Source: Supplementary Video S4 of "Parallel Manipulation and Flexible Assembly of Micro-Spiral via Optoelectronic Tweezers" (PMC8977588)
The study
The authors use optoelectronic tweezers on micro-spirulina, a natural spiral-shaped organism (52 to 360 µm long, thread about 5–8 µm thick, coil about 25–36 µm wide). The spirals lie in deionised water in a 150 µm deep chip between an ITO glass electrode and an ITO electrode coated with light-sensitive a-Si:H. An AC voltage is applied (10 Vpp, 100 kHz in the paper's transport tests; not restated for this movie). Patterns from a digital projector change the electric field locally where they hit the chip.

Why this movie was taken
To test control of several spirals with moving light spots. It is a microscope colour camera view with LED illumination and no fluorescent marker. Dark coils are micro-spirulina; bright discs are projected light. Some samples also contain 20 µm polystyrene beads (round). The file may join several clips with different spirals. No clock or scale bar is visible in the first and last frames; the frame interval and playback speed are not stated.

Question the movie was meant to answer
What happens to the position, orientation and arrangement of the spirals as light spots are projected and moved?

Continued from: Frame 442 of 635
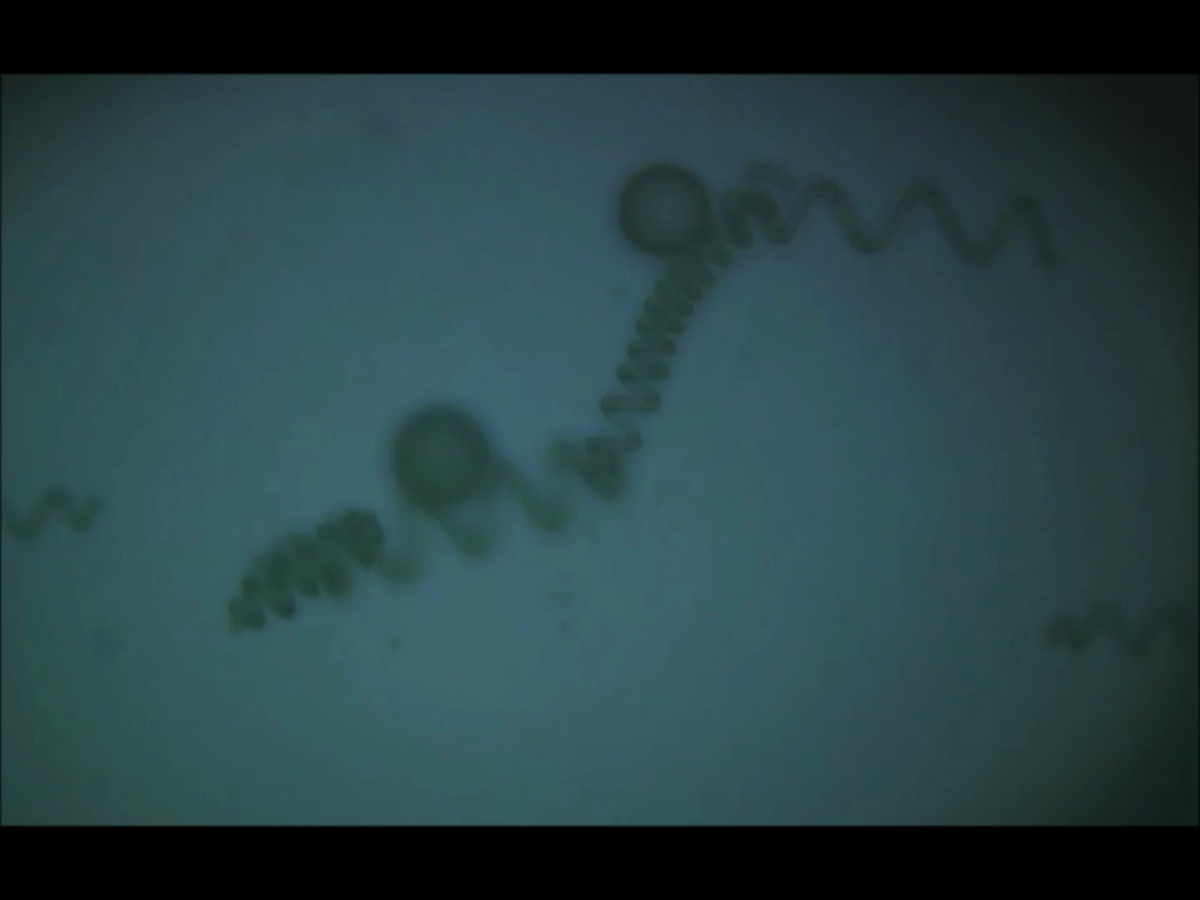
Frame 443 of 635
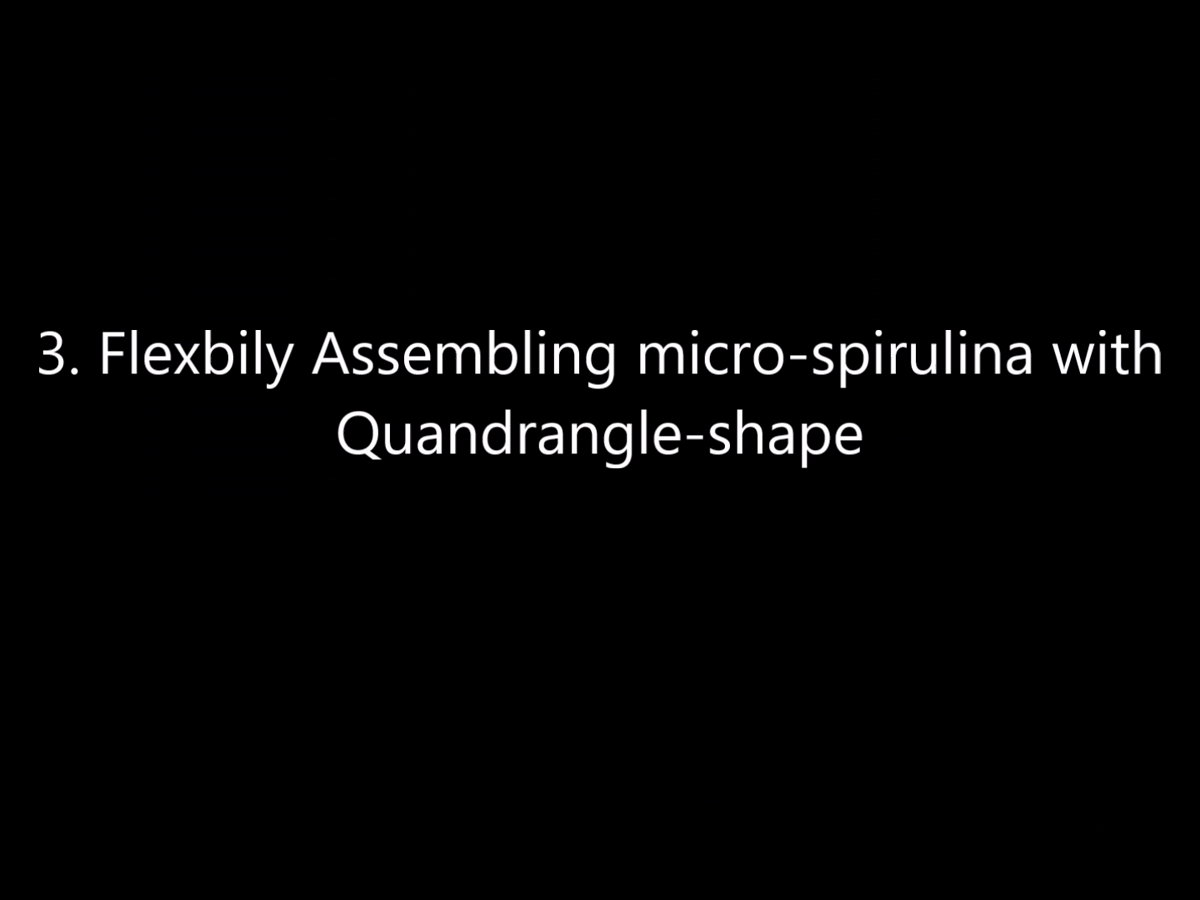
The biology is interrupted here: a title card announcing assembly of micro-spirulina into a quadrangle replaces the live view, so no trichome response can be read from this interval.

The last live view leaves the filaments in a bent chain. The tight helix's tip lies beside or touches the other trichome's open end, and the open coil extends from the hinge. No light spot is visible, but one frame cannot show whether this shape would last without light.

The authors' word "assembling" suggests they treat spirals as units to be arranged, which keeps open the possibility that the hinge joins two filaments. It does not show that cells adhere or grow together. A quadrangle would probably need several spirals positioned and turned separately, or one flexible filament bent at corners. The next clip may use different spirals, so the attachments and hinge inferred so far should not be carried over.

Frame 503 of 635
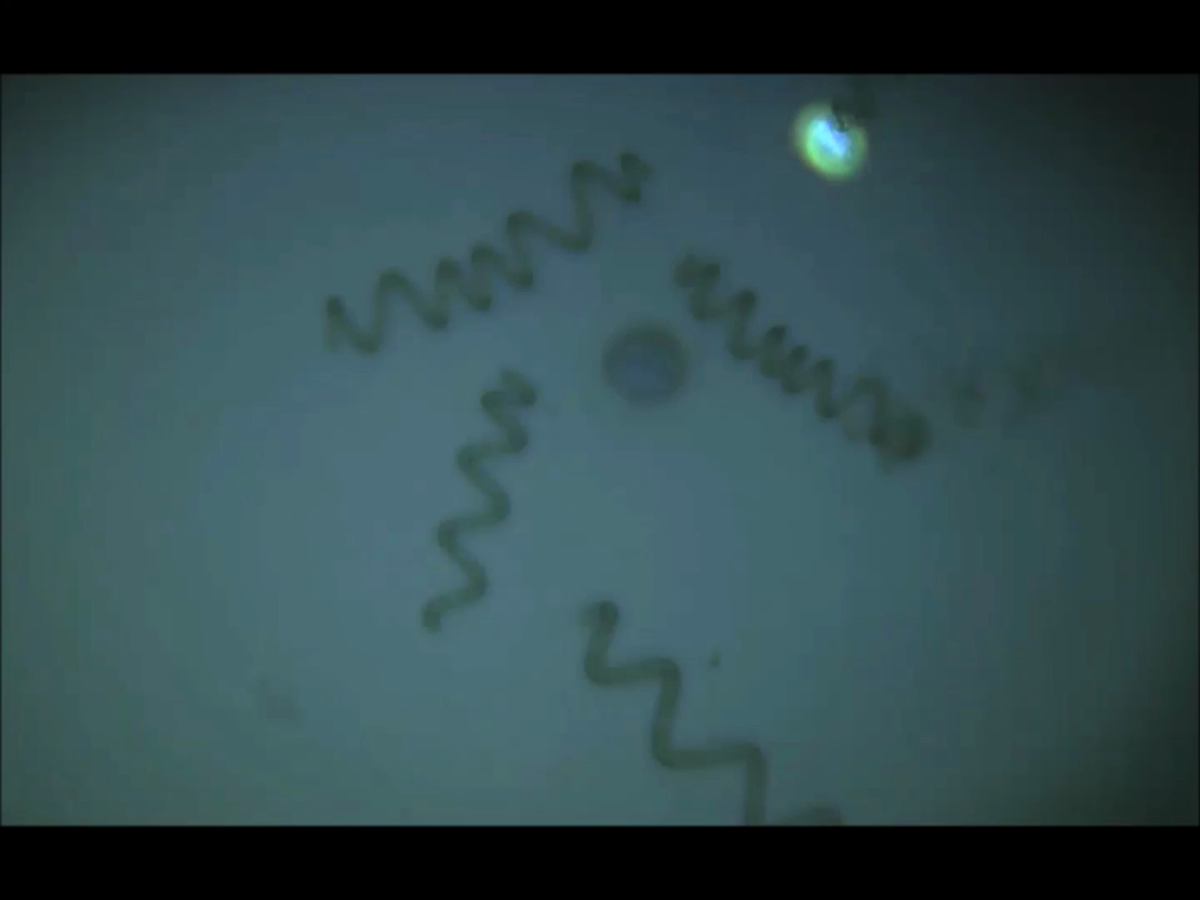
Four separate trichomes now lie in a new scene, so the quadrangle will probably be built from individual filaments rather than by bending one. They form a loose, open arrangement, with clear gaps between their ends and the lowest filament running out of view. Unlike the hinged filaments before, they show no obvious shared junction, so each could be turned and towed with less restraint.

Their pitch differs greatly: the right-hand filament has crowded turns, while the lowest is stretched into a few wide ones, although thread thickness looks similar. Growth conditions or strain could set this difference. The right-hand filament's crowded outer end blurs, perhaps because it tilts or overlaps another filament.

The light spot lies beyond the upper trichomes, touching only a small dark object at its rim, so none of the four is visibly captured. With no motion sampled yet, whether light has already placed them is unknown. The round body among them is probably a bead out of focus.

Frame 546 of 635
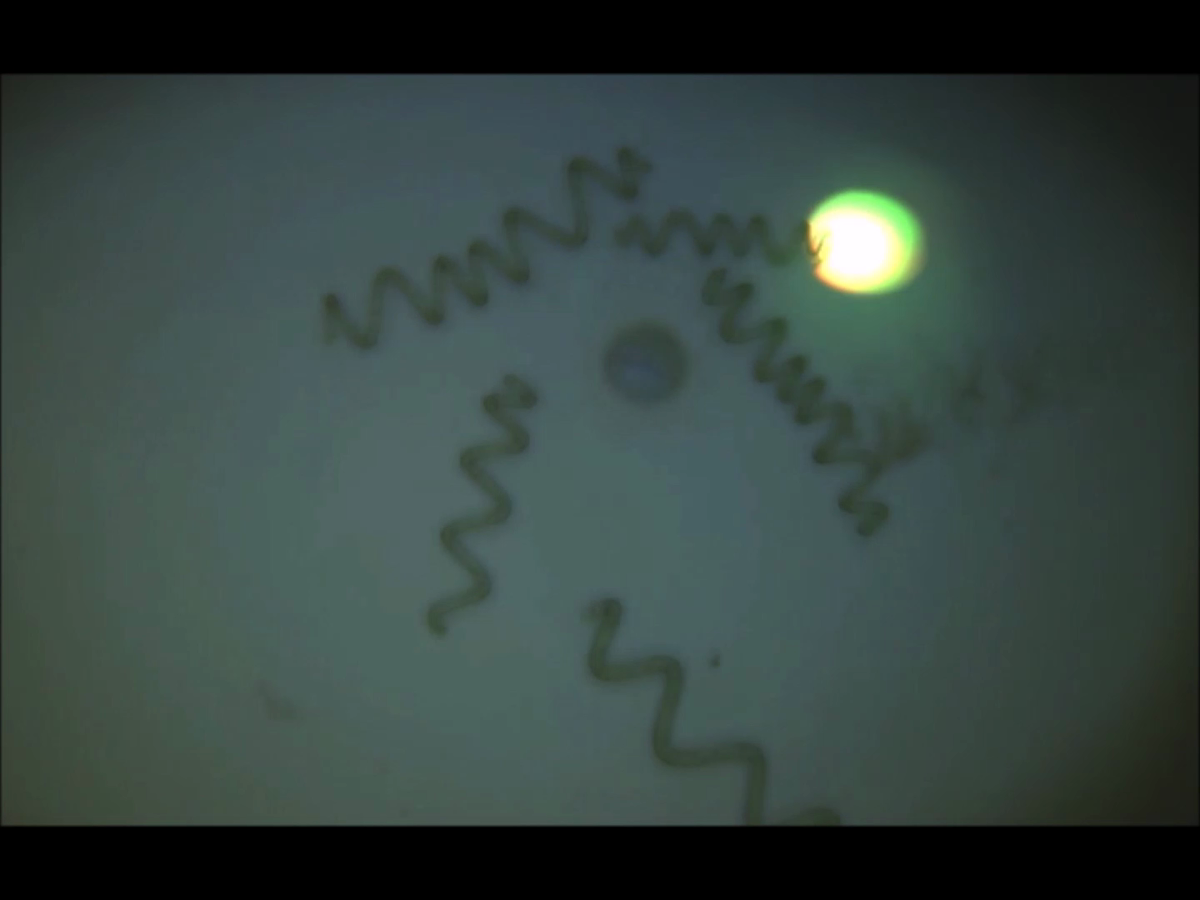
The moving light adds a fifth trichome to the arrangement and reshapes one side, so my count of four was incomplete. This short filament is towed in by its leading end beside the upper trichome. The dark object at the spot's rim was probably that end, already held by positive dielectrophoresis. The filament then swings about 40° through level to a downward slope, its inner end meeting or overlapping the upper trichome. Much of this happens with the light elsewhere, so elastic or inter-filament forces at the contact probably contribute. It returns to level once the spot reaches its other, outer end.

The lowest trichome's tip moves toward the spot, with thread inside the light, then creeps back after the spot leaves. This suggests elastic recoil from a segment held outside the view.

The right-hand filament is caught at its outer end as the spot passes. Clear turns emerge beyond its crowded end while a blurred mass stays behind, so that end probably both tilted and overlapped something else. Once freed, it steepens by about 20° with the light already away.

The left-hand filament and out-of-focus round body barely move, arguing against bulk flow. The loop remains open, with no proof of binding.

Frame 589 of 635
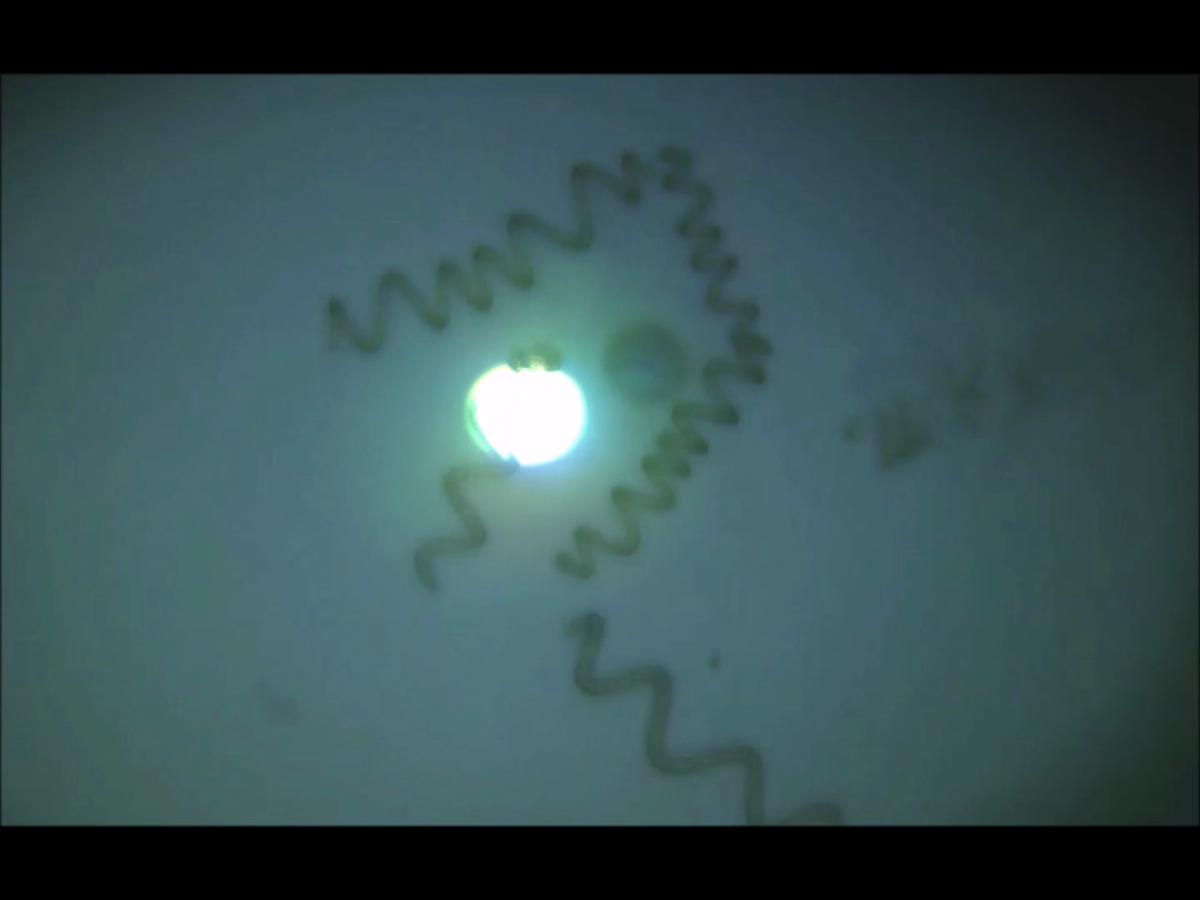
The roaming light turns loose trichomes into three connected-looking sides of the quadrangle. The spot first tows the short filament's outer end around and past the upper trichome's tip, turning it by more than a right angle so that it stands steeply, and then draws its other end against the right-hand filament. As the spot moves out and inward again, the right-hand filament follows by its outer end. Turns inside the light again favour positive dielectrophoresis, and the filament swings through about 65° to point inward, forming a new corner. The short filament slides along by a few thread thicknesses until its outer end is level with the upper trichome's tip, so the overlap probably passes on the pull.

That corner persists with the spot elsewhere, so drag or weak adhesion probably suffices to hold it; entanglement or binding at the contacts is not shown. The lowest trichome's tip is tugged toward the passing spot, then settles close to its earlier place, as expected of a tethered filament.

The left-hand filament is tugged several times, and is finally captured at mid-length and pulled slightly toward the upper trichome, but it does not yet close the fourth side. The blurred mass stays behind, confirming that it is separate from the right-hand filament, and the round body stays put.

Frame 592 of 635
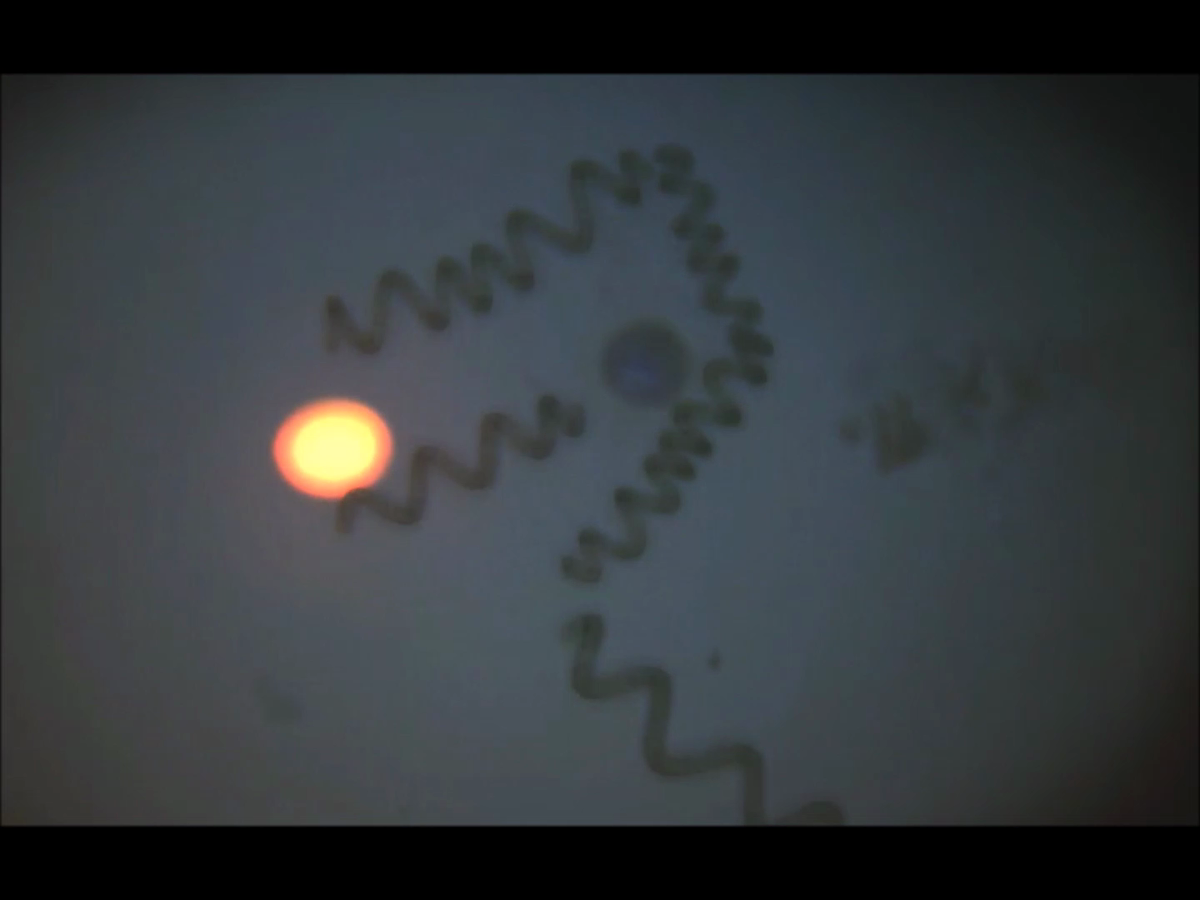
The light turns the left-hand trichome by its outer end, probably to prepare it as the missing fourth side. While the spot slides from mid-length over the outer half, the filament barely rotates; once the spot passes beyond the outer end, that end swings after it and the trichome turns quickly by about 30° toward level. This fits positive dielectrophoresis: a pull near the middle has little leverage, whereas a pull on the terminal cells gives strong torque.

The inner end swings the opposite way, away from the upper trichome, and the middle moves only slightly outward. The filament therefore pivots freely against viscous drag, with no sign of an anchor. Its turns keep nearly the same overall length, so the coil rotates as a stiff body rather than stretching.

The other three sides and the round body stay put, again arguing against bulk flow. The fourth side remains open: the turned filament now lies inside the gap, roughly alongside the upper trichome.

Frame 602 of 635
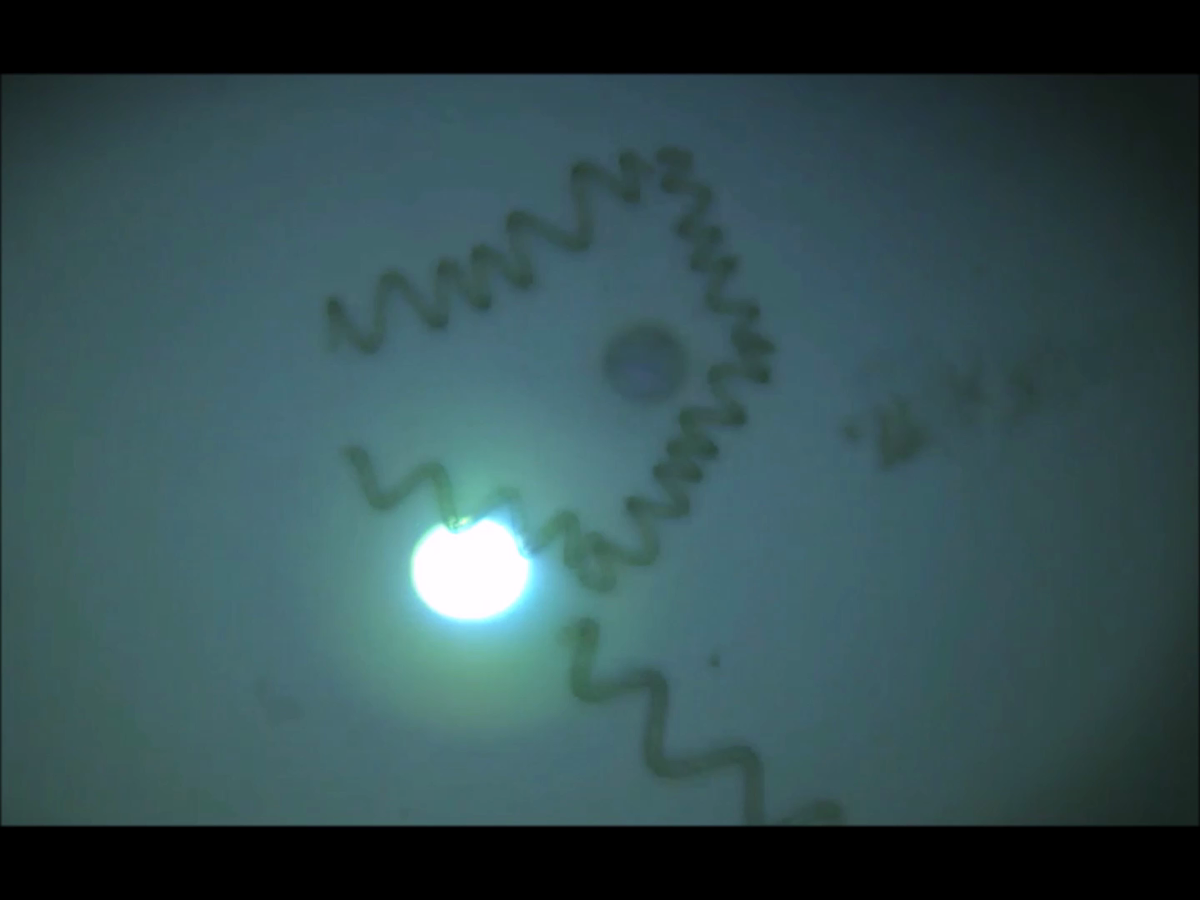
The light places the left-hand trichome as the quadrangle's fourth side and brings three of the four corners together. First its outer end follows the spot toward the upper trichome, bringing the filament to level. The spot then catches the inner half, with turns visible inside the light, and drags it outward past the right-hand filament's tip. The inner end drops, mostly in one quick swing, while the outer end moves much less, so the trichome turns about 50° overall and keeps nearly the same length. Positive dielectrophoresis on either half therefore steers the whole stiff coil.

The inner end now overlaps the right-hand filament's tip. As the inner end neared, that tip first shifted away by about a thread thickness and then swung back. Weak repulsion between side-by-side polarized trichomes, or fluid pushed ahead of the coil, could explain the first move, so mutual attraction is not needed and adhesion is not shown. The contact persists over the last frames while the spot is still close.

A gap remains between the outer ends of the left-hand and upper trichomes. The upper one barely moves even with the spot on its end, so drag or weak surface adhesion probably holds it.

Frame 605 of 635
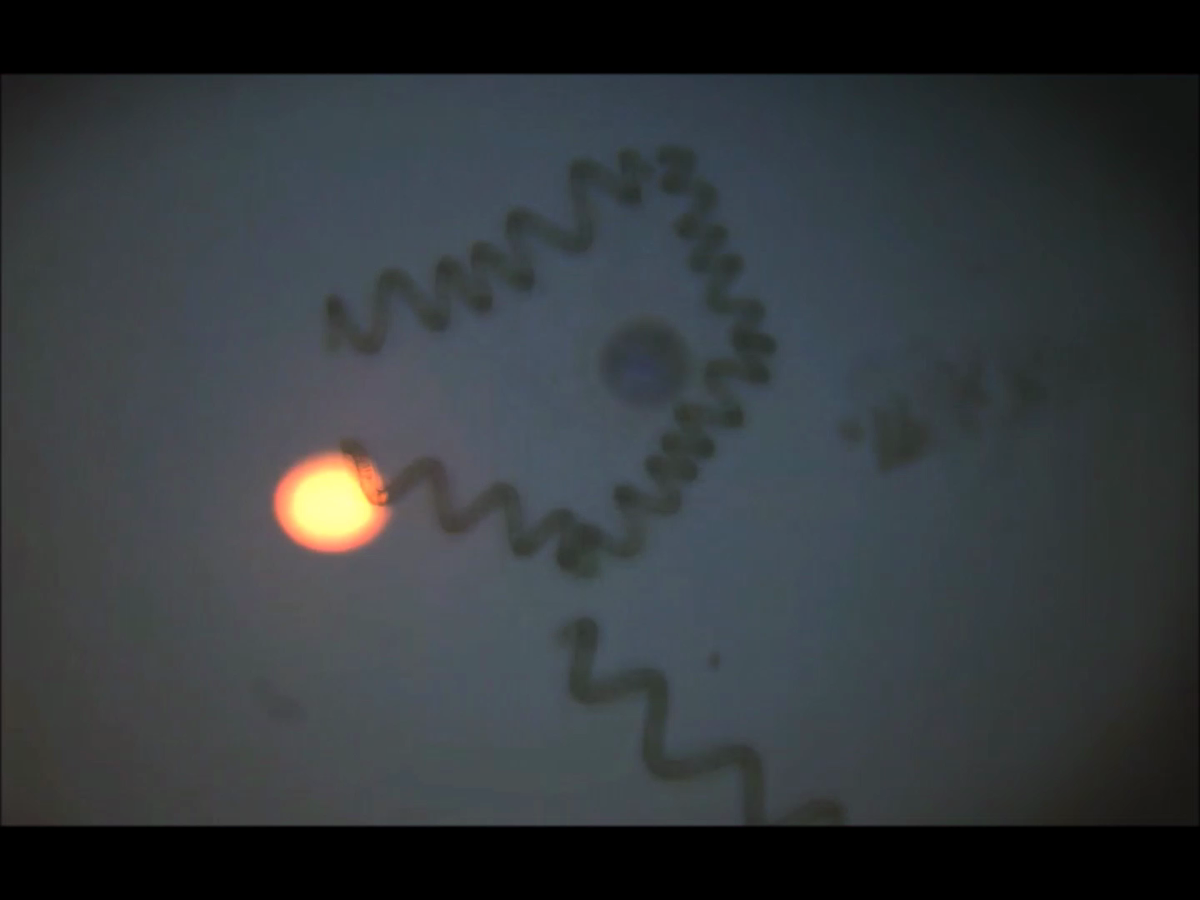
The light now fine-tunes the new corner: the left-hand trichome slides a short way along its own axis toward whichever half is lit, with little turning. As the spot shifts inward, the outer end advances toward the corner by about a thread thickness. Once the spot jumps to the outer end, that end returns most of the way, and the terminal turn stays in the light. These reversals again fit positive dielectrophoresis.

The right-hand trichome responds along its whole length. It first shifts by up to about half a thread thickness toward the spot; when the light moves away, its far half returns, while the half nearer the corner ends slightly displaced toward the left-hand trichome, still overlapping its inner end. Direct attraction could explain the first move, while contact, entanglement or polarization may keep the pair together; true adhesion remains unproven. The upper trichome stays put.

The fourth corner is still open, with its gap almost unchanged. The dimmer spot coincides with a darker whole view, so it does not by itself show a weaker field.

